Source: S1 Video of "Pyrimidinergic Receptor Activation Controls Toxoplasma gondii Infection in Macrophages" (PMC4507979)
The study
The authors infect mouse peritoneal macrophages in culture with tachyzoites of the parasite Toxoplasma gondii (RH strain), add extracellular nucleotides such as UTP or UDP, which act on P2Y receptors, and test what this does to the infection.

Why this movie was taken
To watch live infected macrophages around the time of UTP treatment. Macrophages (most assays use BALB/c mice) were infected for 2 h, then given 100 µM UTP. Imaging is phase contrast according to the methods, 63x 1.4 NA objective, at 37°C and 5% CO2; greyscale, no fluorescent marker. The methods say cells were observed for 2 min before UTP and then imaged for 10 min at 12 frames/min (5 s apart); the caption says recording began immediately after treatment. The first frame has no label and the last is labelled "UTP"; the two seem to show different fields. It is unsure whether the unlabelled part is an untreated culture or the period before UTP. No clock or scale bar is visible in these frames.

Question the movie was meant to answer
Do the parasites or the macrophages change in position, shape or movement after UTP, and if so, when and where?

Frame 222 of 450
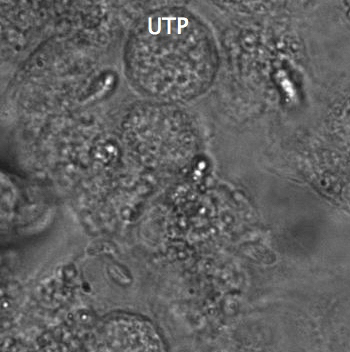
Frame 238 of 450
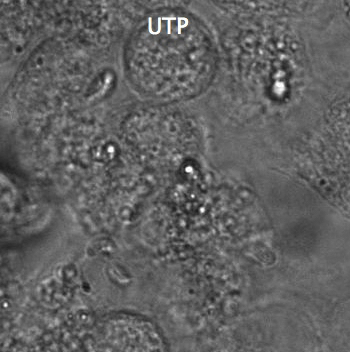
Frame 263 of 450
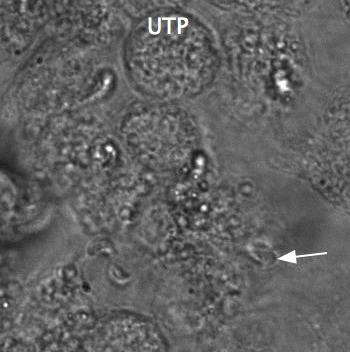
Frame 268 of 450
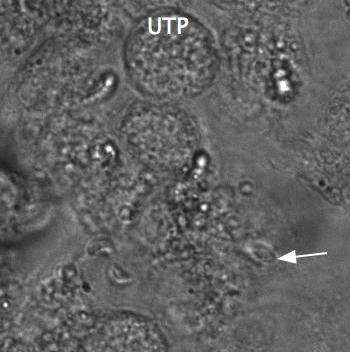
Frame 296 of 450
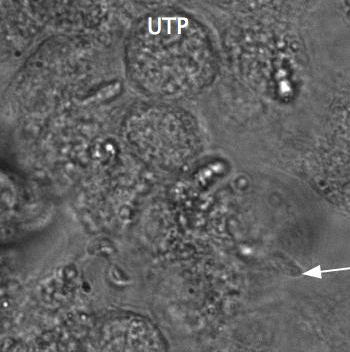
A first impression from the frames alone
A large, organelle-poor host dome inflates around a motile flank tachyzoite, which ends up lying along the dome's wall. Frames: a lobed margin at 219-238 fades at 244, returns, and by 316-347 is a smooth rounded dome with almost no granules. The marked parasite moves from near the dome's lower edge to its outer side and then lies roughly parallel to the wall, with fine concentric lines beside it to the end. Knowledge: blebs are cytoplasm-filled and exclude large organelles, and gliding tachyzoites can deform membranes. Inference: the parasite may leave its vacuole but be trapped under host plasma membrane, sliding along a bleb it helped to raise. This would be a stalled egress in which the host membrane yields without breaking. A flat lamella with the parasite above or below it fits nearly as well.

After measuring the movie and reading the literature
Host cell bubble swells before parasite moves out
In one infected macrophage after UTP, a large clear bubble grew steadily from the cell's edge, was most of its final size before a nearby Toxoplasma parasite jumped outward, and then nearly stopped growing while the parasite came to lie along its wall.

What cannot be settled comes first. This is one dome beside one parasite in one cell, seen in a single phase-contrast plane, with no membrane label and no untreated record of the same field. Whether the parasite is under the host membrane, and what started the dome, are untested.

What is seen is clear. After a thin lamella at the flank disappears (by about frame 154-160), an edge leaves the granular margin at about frame 172 and moves outward in all sampled directions. Two-slope fits in 7 of 7 directions give 2.0-2.9 px per still, then 0.2-0.6 after a break at 322-340. The same place earlier, and nine other margins, give clearly lower normalised scores. The edge's apparent loss at 244 is only a loss of contrast. The final dome is about two parasite lengths across and nearly free of granules.

The parasite jumps outward at 292, swings until 310, and in all 19 stills from 334 lies along the wall, flexing. By 292 the front on the parasite side had reached about 60-69 px of a final 74-76, and growth then fell to about a third before stopping. So the jump did not raise the dome. One finding goes against a wholly passive parasite: it changed pose at 244-286, when growth was fastest, so earlier help from its movement or secretions stays possible, at about one in four.

The best explanation is a large host bleb, which as a class follows cortex rupture or detachment and internal pressure. Damage by the parasites or the UTP-driven calcium rise could have opened the cortex; the movie cannot choose. Enclosure of the parasite I put at a little under one half. For it: a dark rim lies outside the parasite to the end. Against it: its tip at 304 passed the dome's reach, and the authors report that egressed parasites after UTP are slow or almost motionless.

The paper marks this parasite as egressing; the passages I read mention no bleb, and the SEM figure shows only small vesicles beside emerging parasites. The nearest known case is PLP1-mutant tachyzoites entrapped in spherical structures; Pseudomonas swims in host blebs. What is left as new is the order of events in one wild-type case. A membrane dye with depth, and SAG1 staining without permeabilisation, would decide whether this egress was stalled.

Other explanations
1. The moving parasite raises the dome (first reader): 5% for the outward jump, about 25% for some earlier help. For: the dome borders it; pose changes at 244-286 coincide with the faster growth. Against: start 20 stills before the jump, origin about 45 px from it, and growth slows from about 292.
2. Flat lamella spreading with the parasite above or below: 20%. For: one phase plane, even early growth. Against: rounded outline, several rim fringes, plateau, no ruffles.
3. Swollen vacuole: 5%. For: round and clear. Against: its edge is the outer cell margin from the start.
4. Parasite truly egressed and stuck outside against the wall: 55% for position. For: the authors mark it as egress and say (data not shown) that egressed parasites after UTP are slow or almost motionless; its tip at 304 is about 103 px from the origin, beyond the dome's reach of about 70-77. Against: along the wall inside a dark rim for 19 of 19 later stills.
5. The slowing at 292 comes from the parasite leaving (a pressure release): about 15%. For: timing within a few stills. Against: two-slope fits put the break at 322-340, not at 292, and a plateau is ordinary for blebs.
6. Drift, focus or display artefact: below 3%.

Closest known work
Nearest: PMC6294395 (opened, passages): TgPLP1 loop-mutant and null tachyzoites stay entrapped in spherical structures after induced egress. Same: parasite retained by a rounded structure on exit. Differs: mutant parasites, no growing host dome. Left as new: only the order of events in one wild-type case, a clear host dome first and the parasite at its wall afterwards; enclosure is unproven.
PMC4223073 (opened, passages): spherical failed-egress structures and PLP1-dependent host wounding; no bleb in the passages.
PMC7763550 (opened, passages): host actin collapse and host-membrane merosomes in Plasmodium liver-stage egress; summarises host Gq signalling in Toxoplasma egress. Other parasite, no macrophage bleb.
PMC6703432 (opened, passages): Pseudomonas swims inside host membrane blebs without cytoskeleton; a bacterium in epithelium.
PMC3989058 (opened, passages): blebs follow cortex rupture or detachment plus pressure.
PMC8986705 (opened, passages): Neospora egress in 3D; no dome.
Not opened: PMC6243158 (apoptotic blebs of infected HeLa cells), PMC12549874 (membrane perforation during invasion).

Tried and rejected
First path tracker locked to static features or the neighbour cell in 3 of 5 directions; dropped. The front detector is unreliable before about 238, where noise gives outlying radii and even negative slopes. Single-window fit at -20 degrees over 232-286 gave 0.0 by locking to a static feature, while -10 gave 3.0; the two-slope fits replaced both. My earlier statement that the parasite sat still before 292 was tested and narrowed: no outward jump, but pose changes. Registration of the late parasite is contaminated by the static wall. Mean grey level inside the dome did not change, so no thickness is derived. A smooth lower-left patch is there from 58 and does not grow. No scale bar, so no micrometre rates.

